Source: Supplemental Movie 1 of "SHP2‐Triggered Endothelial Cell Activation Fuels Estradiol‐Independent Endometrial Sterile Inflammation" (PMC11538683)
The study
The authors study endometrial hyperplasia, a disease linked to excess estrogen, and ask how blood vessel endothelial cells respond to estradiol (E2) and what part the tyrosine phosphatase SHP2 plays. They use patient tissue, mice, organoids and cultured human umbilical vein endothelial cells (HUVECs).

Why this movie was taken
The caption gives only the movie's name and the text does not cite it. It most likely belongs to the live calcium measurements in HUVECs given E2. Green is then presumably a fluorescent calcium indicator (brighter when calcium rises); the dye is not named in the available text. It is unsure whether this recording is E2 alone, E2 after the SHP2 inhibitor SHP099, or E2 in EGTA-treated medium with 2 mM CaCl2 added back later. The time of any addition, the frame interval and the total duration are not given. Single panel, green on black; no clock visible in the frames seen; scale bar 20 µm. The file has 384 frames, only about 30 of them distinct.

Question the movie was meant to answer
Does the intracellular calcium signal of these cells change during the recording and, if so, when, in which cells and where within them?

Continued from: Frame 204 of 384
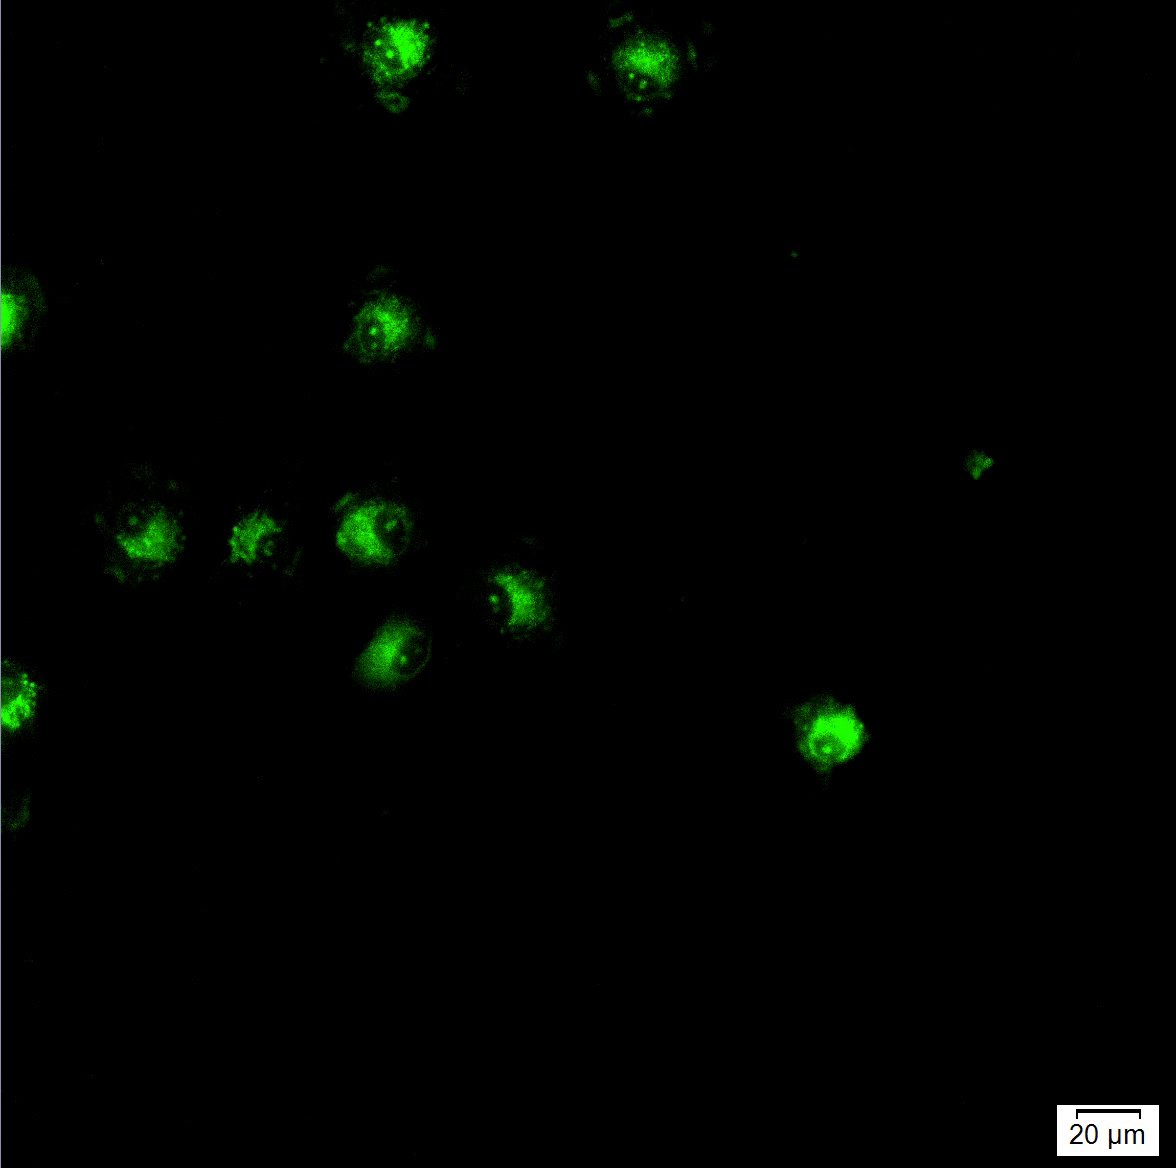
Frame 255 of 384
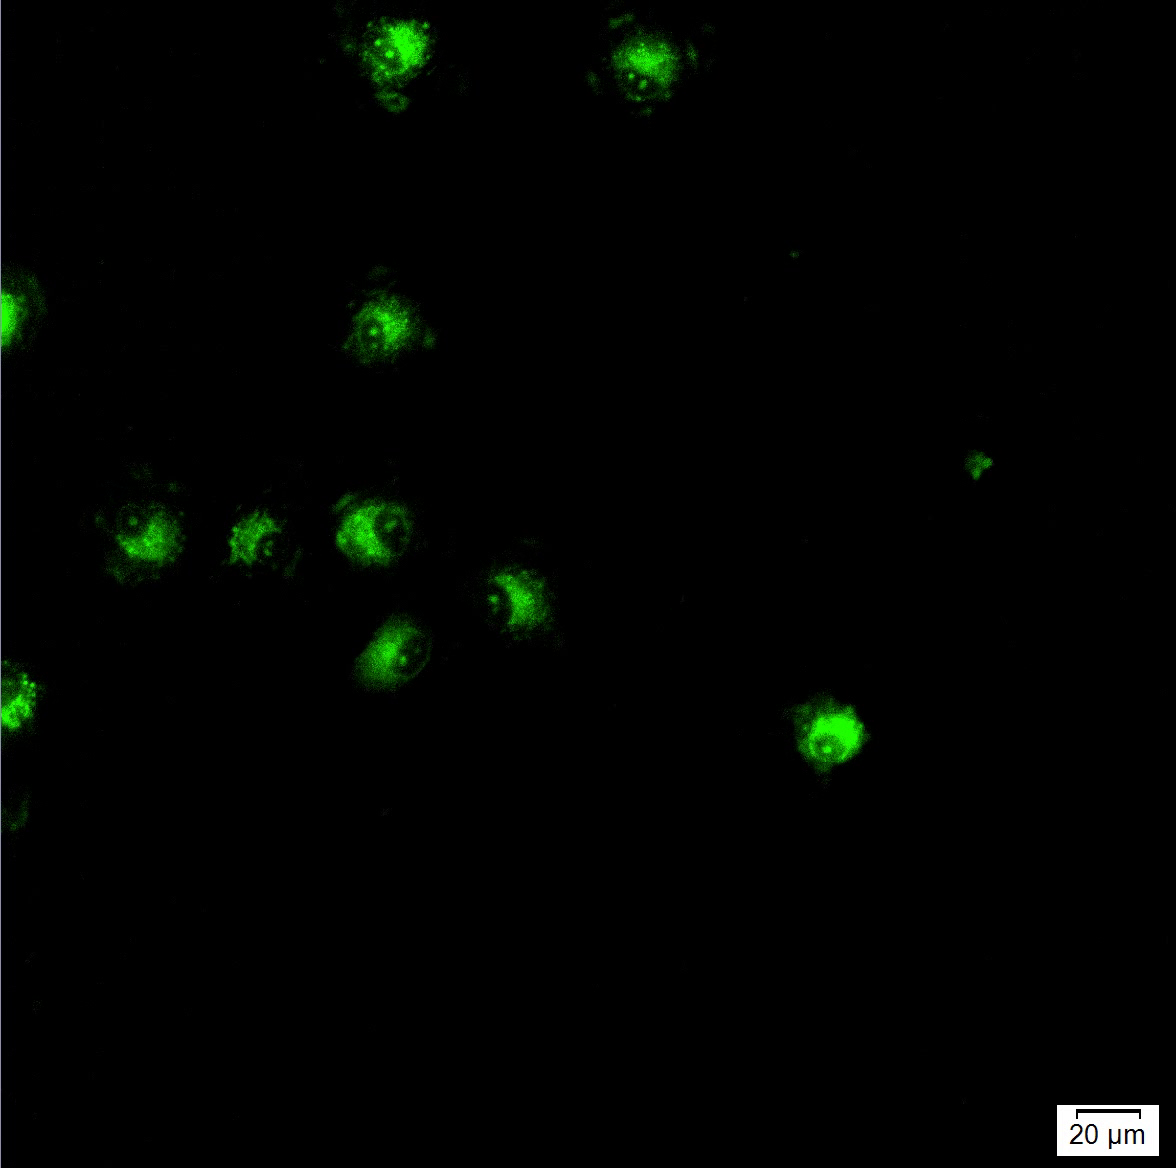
The endothelial cells stay near their steady level, with no cell fading, oscillating or clearly brightening between frames 204 and 255. Perinuclear signal rises by only about 0–3%, and the isolated clump by about 4%, so this residual creep is no evidence of calcium. Thin margins become slightly easier to see. Puncta, nucleolus-like spots and dark nucleoplasm keep their places, so focus is nearly stable.

The renewed rise at stable focus that would favour calcium has not come, so the earlier brightening remains unproven. A steady level could mean that entry, probably through Orai channels, balances pumping by PMCA and SERCA, or simply that the cells are at rest and in focus. Nothing here resembles calcium returning to store-depleted cells, which would normally bring a brisk rise. Brief spikes could still fall between the few distinct frames, and dye held in organelles would report cytosolic calcium poorly.

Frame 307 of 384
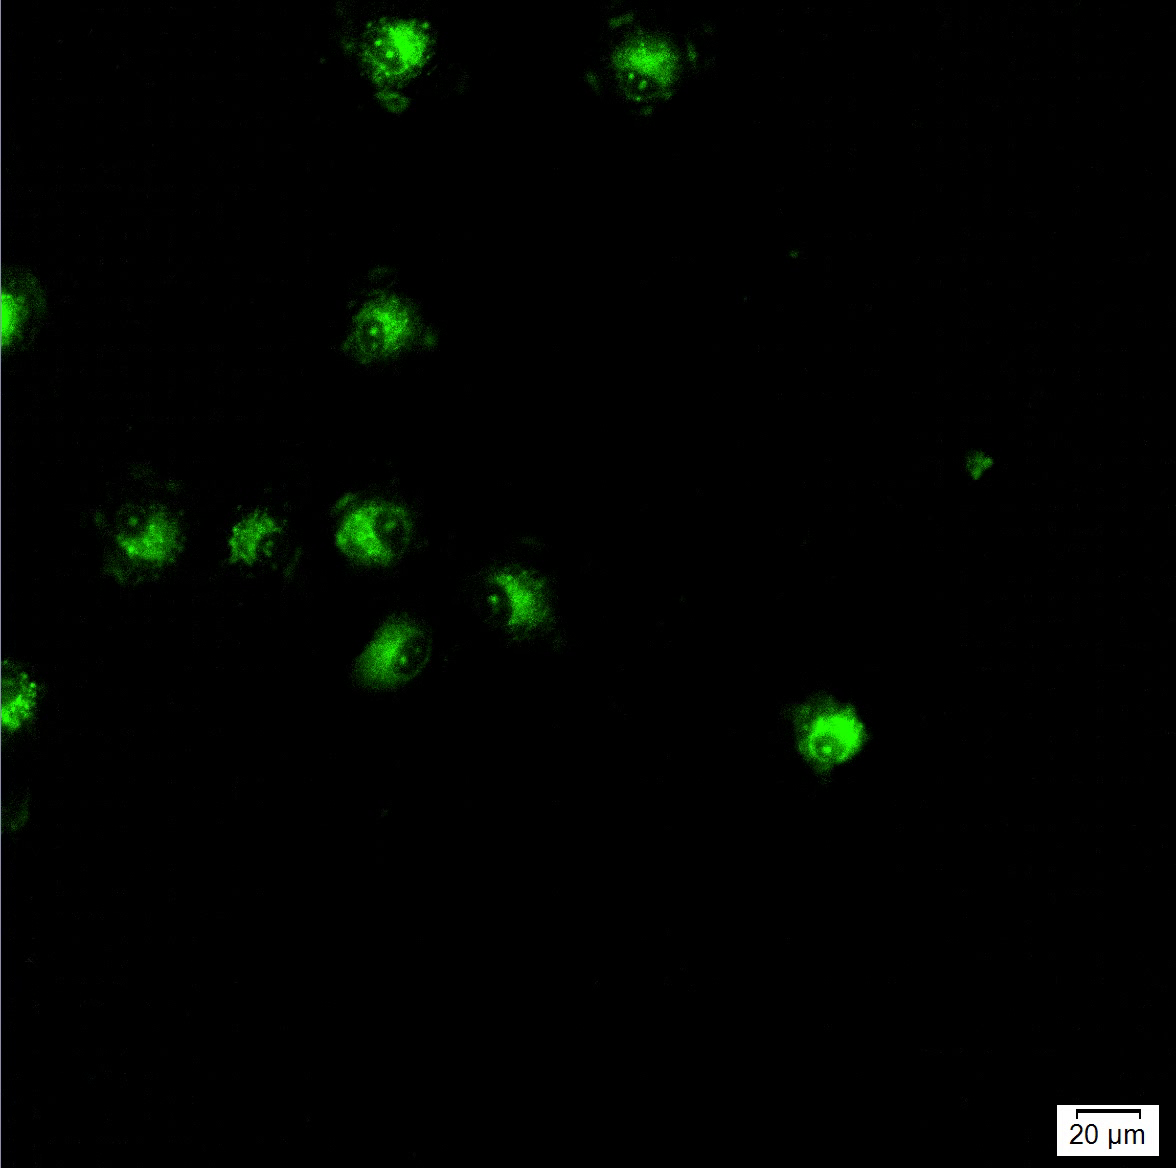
The endothelial cells remain in a steady state: between frames 255 and 307 no cell fades or oscillates, and no wave crosses any of them. Perinuclear signal drifts upward by at most a few percent, as does the isolated clump, so the drift need not be biological.

The cells also keep their outlines and do not visibly retract, so there is no sign of the contraction that strong, sustained calcium signals can drive through myosin in endothelial cells. The puncta barely shift. Lysosomes and mitochondria in living endothelial cells usually move noticeably within minutes, so probably either little real time has passed or these organelles are unusually still. If the time is short, the lack of decay says little about Orai entry, because pumps may not have had long enough to clear a rise. Resting cells with leak and pumping in balance would look the same.

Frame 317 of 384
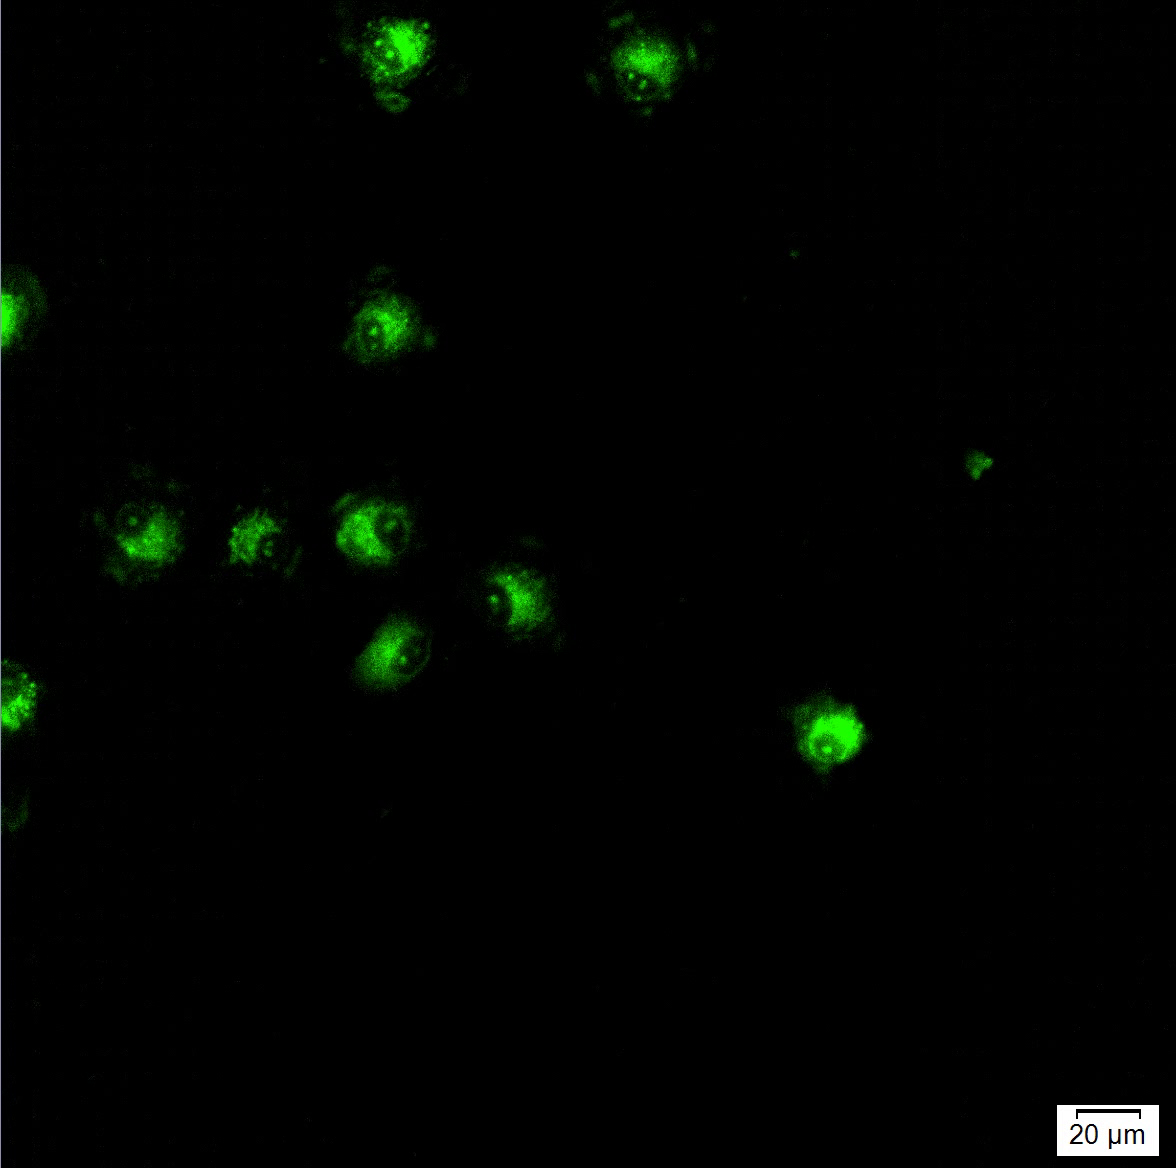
The endothelial cells did not visibly change between frames 307 and 317. Each keeps its own signal level, and the small middle cell's slightly crisper granules and nucleus-side spots are no more than flicker or slight refocusing. The puncta, nucleolus-like spots and faint patches at the cell margins stay in place, and no cell starts a spike or wave.

Dim and bright cells hold steady alike. A slow calcium rise could in principle be hidden by bleaching of the dye, but the two would have to cancel in every cell, which is unlikely. More probably calcium leak and entry are matched by PMCA and SERCA pumping, whether at rest or at a raised level. The margins add a little: calcium entering through plasma membrane channels would reach thin peripheral cytoplasm first, and those patches do not brighten, so there is no sign of new entry, though this dye distribution would report it weakly.

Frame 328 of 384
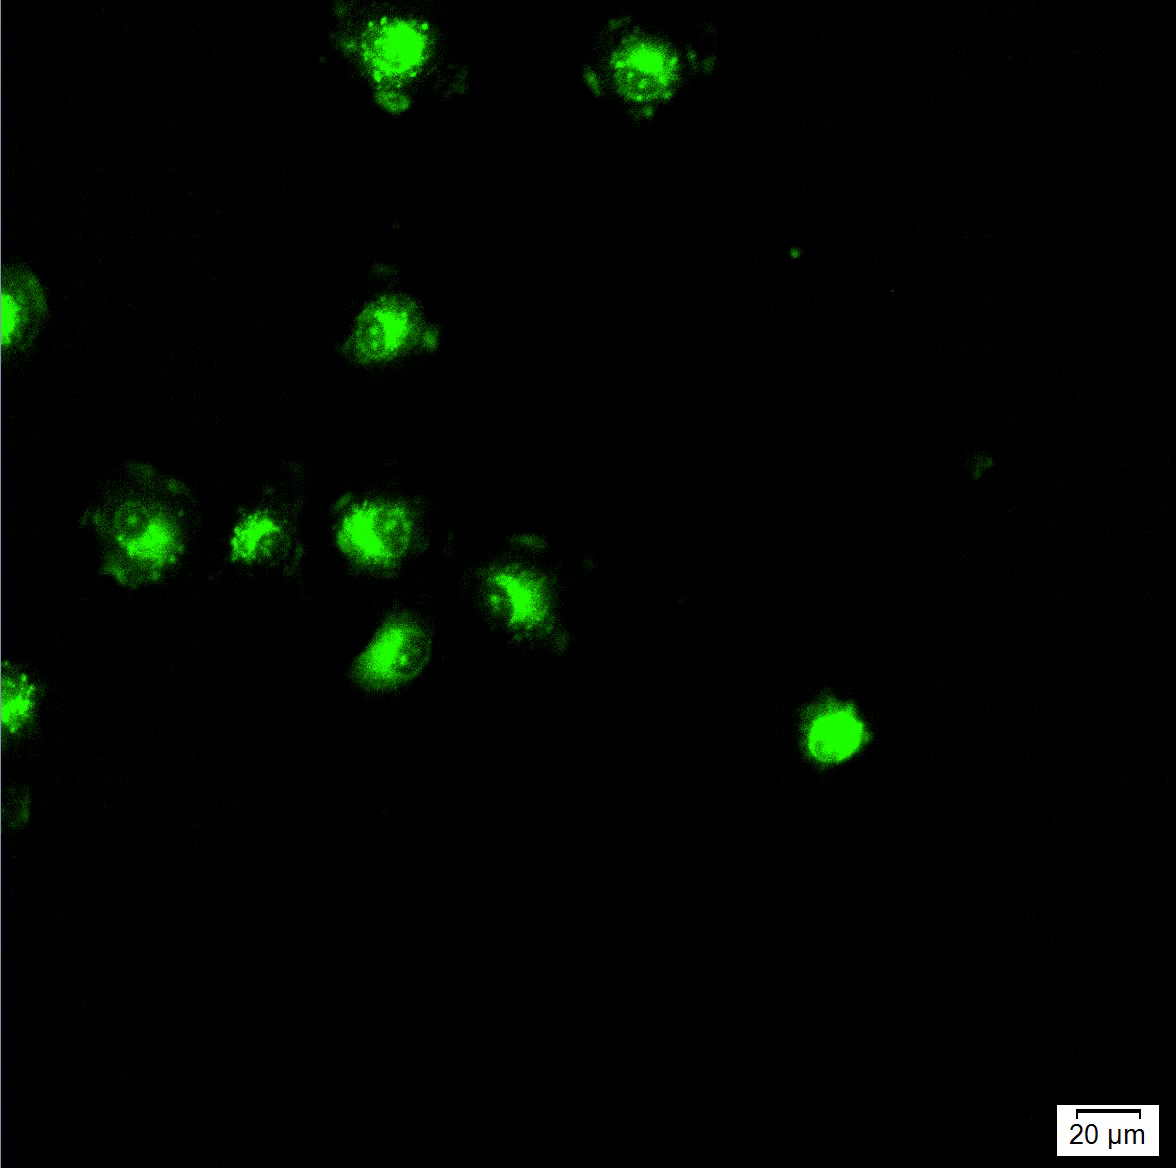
The endothelial cells now show the strongest evidence yet for a calcium rise: in one step between frames 317 and 328 nearly all of them brighten together. Perinuclear cytoplasm rises by about 40–80% in most cells and reaches the detector's limit in several, so the true gain is probably larger. Thin margins lift, clearly around the leftmost cell of the row, and the nucleoplasm of six measurable nuclei rises about three- to fourfold, as expected if calcium spreads through the cytosol and nuclear pores. Nucleolus-like spots remain visible in most of these nuclei, so simple blurring does not explain the rise, although out-of-focus cytoplasm may add to the nuclear haze.

Focus has probably shifted too: the isolated clump loses about 70% of its signal while keeping its outline, a tiny speck brightens, new bright puncta appear at the flanks of the far cell of the upper pair, and the rounded cell's nucleus is largely veiled. The clump's fading argues against brighter illumination, but a different plane could contribute.

Such synchrony suggests a shared trigger, perhaps a solution addition. Estradiol-driven store release or calcium entering after re-addition would both fit; no origin is resolved. The long steady level before this is therefore best treated as the baseline for this response.

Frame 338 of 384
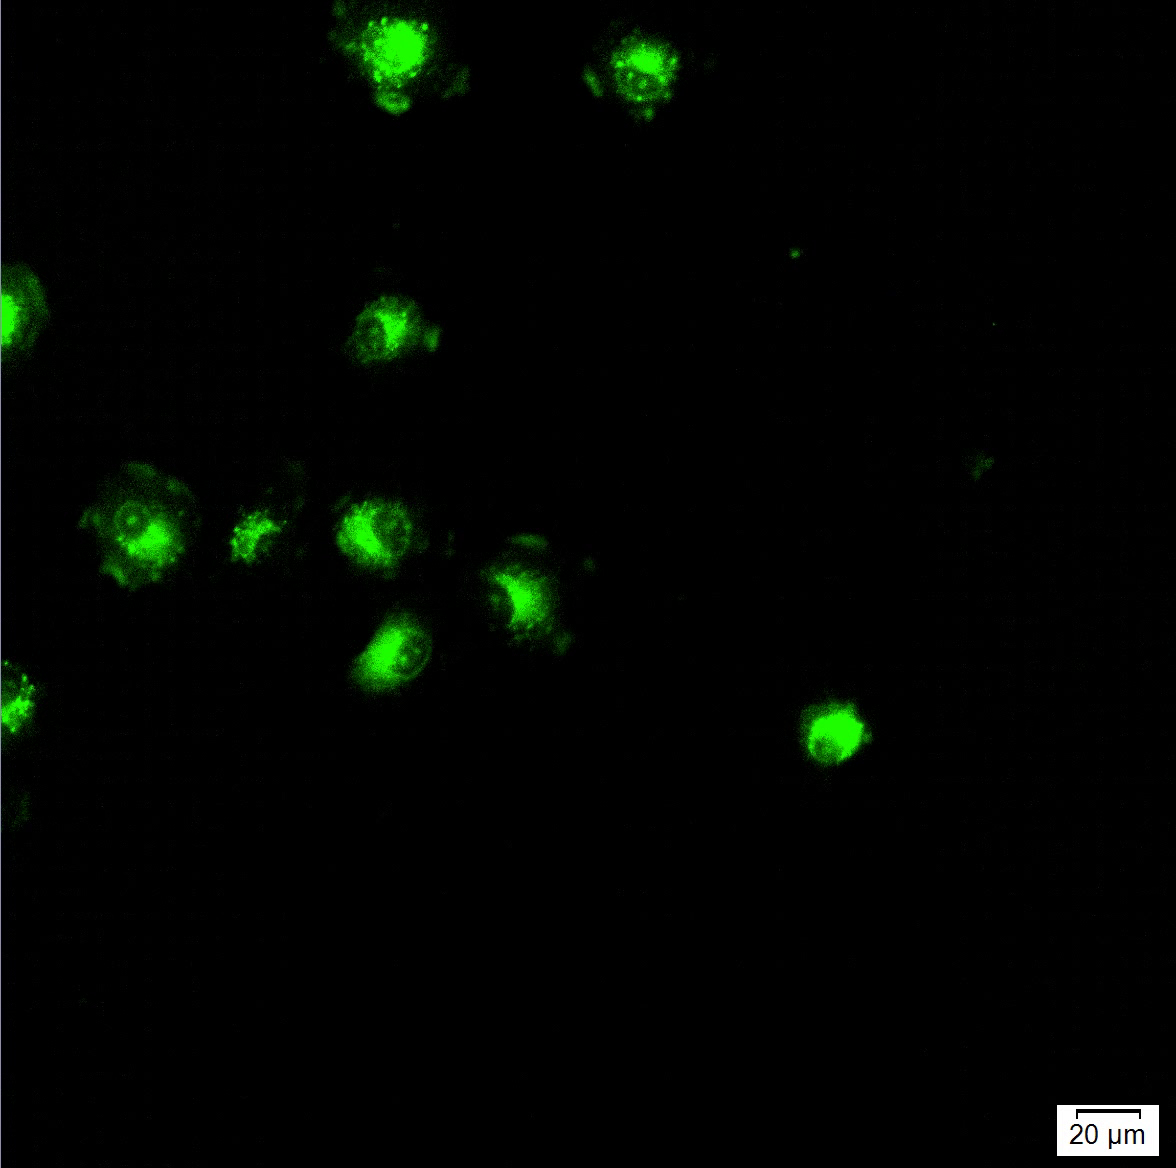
The endothelial cells now diverge: some lose part of the frame-328 brightening while others keep it or go on rising. The small middle cell and the cell above the row dim most, by about a quarter in their perinuclear cytoplasm, and the row's third cell, the crescent-shaped cell and the far cell of the upper pair by about 15%. The rounded cell has begun to dim, despite saturation, and its nucleus reappears. The leftmost cell, the smooth cell and the nearer cell of the upper pair hold, and the thin margins of the leftmost and nearer cells brighten by 20–30%. PMCA and SERCA clearing calcium in some cells, with continued entry in others, could produce this mixture.

The nuclei divide the same way. The middle, third and crescent-shaped cells lose nuclear haze and much of their nucleolus-like spots, while the leftmost and smooth cells keep both. The middle cell's puncta sharpen, so a change in focal plane probably contributes in cells like it. One shared shift explains the whole pattern less easily, because neighbouring cells on the same dish change in opposite directions, although cells of different height could respond differently. The isolated clump stays faint and steady. A partly recovering, cell-specific calcium response is plausible, but its source is unresolved.

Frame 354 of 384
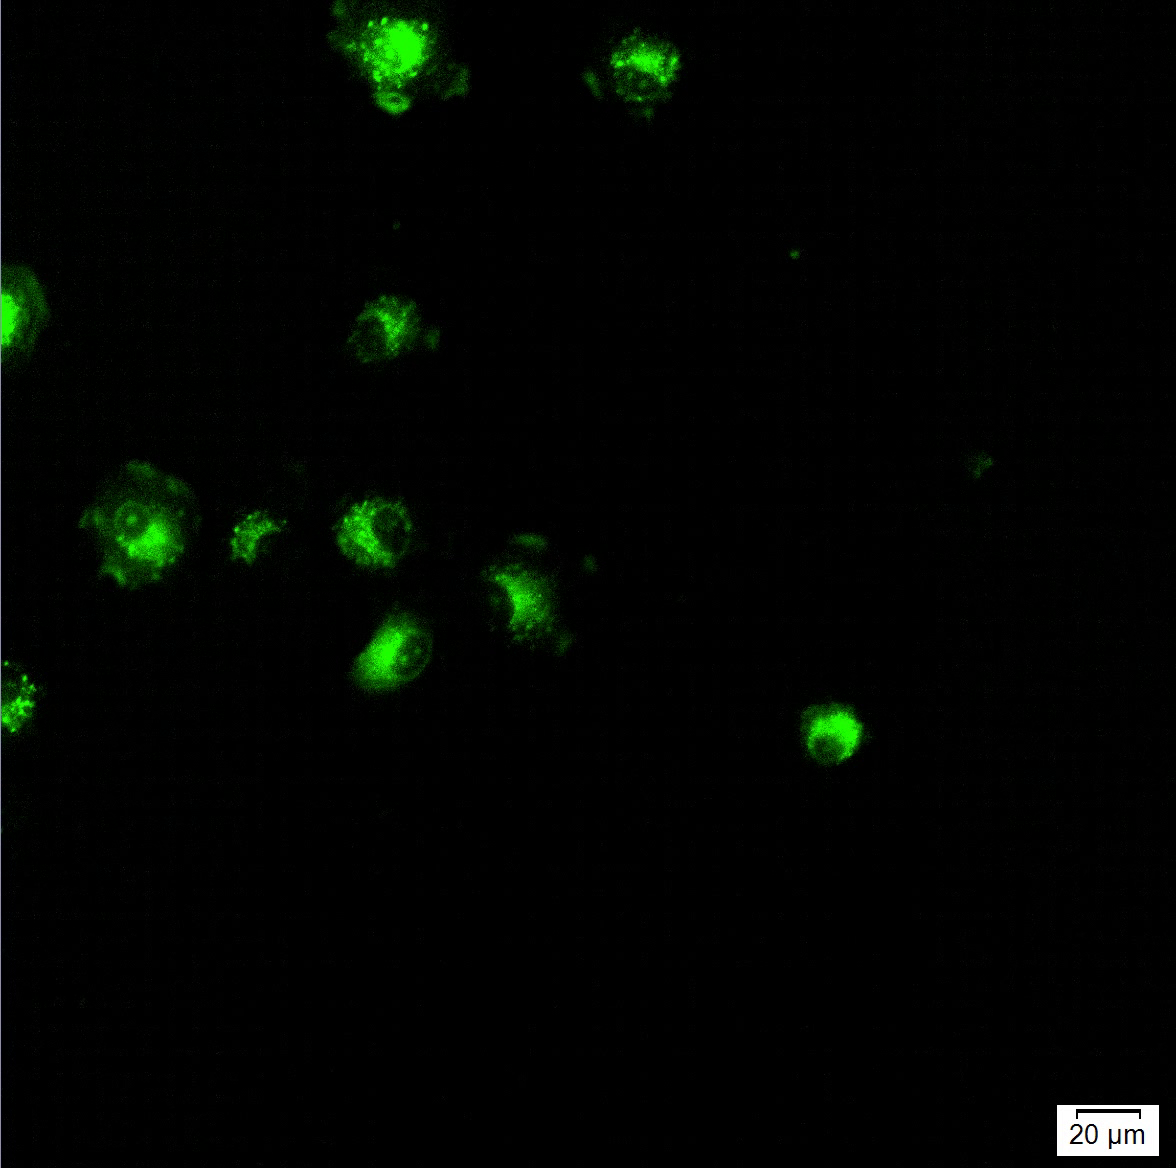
The endothelial cells continue to separate into those losing diffuse signal and those holding it. Nothing changes by frame 341. By frames 346 and 354 the small middle cell, the row's third cell, the cell above the row, the crescent-shaped cell, the far cell of the upper pair and the rounded cell have all dimmed in steps. Their puncta and dark nuclei stand out as the haze thins, which fits PMCA and SERCA lowering cytosolic calcium around dye held in organelles. The middle, third and rounded cells and the cell above the row are now dimmer than just before the frame-328 rise. Simple recovery would stop at that baseline, so dye loss, bleaching or a focus change may be adding to any fall in calcium.

The leftmost cell and the nearer cell of the upper pair keep nearly all their perinuclear signal, and their thin margins rise slightly further before levelling off; the smooth cell dims by only about 10%. The clump stays faint but steady, so dimmer illumination or uniform bleaching explains this poorly. Nucleolus-like spots fade in the dimming cells but persist in the leftmost cell. A moving focal plane could remove them in cells of one height, and continued calcium entry could sustain the cells that hold.

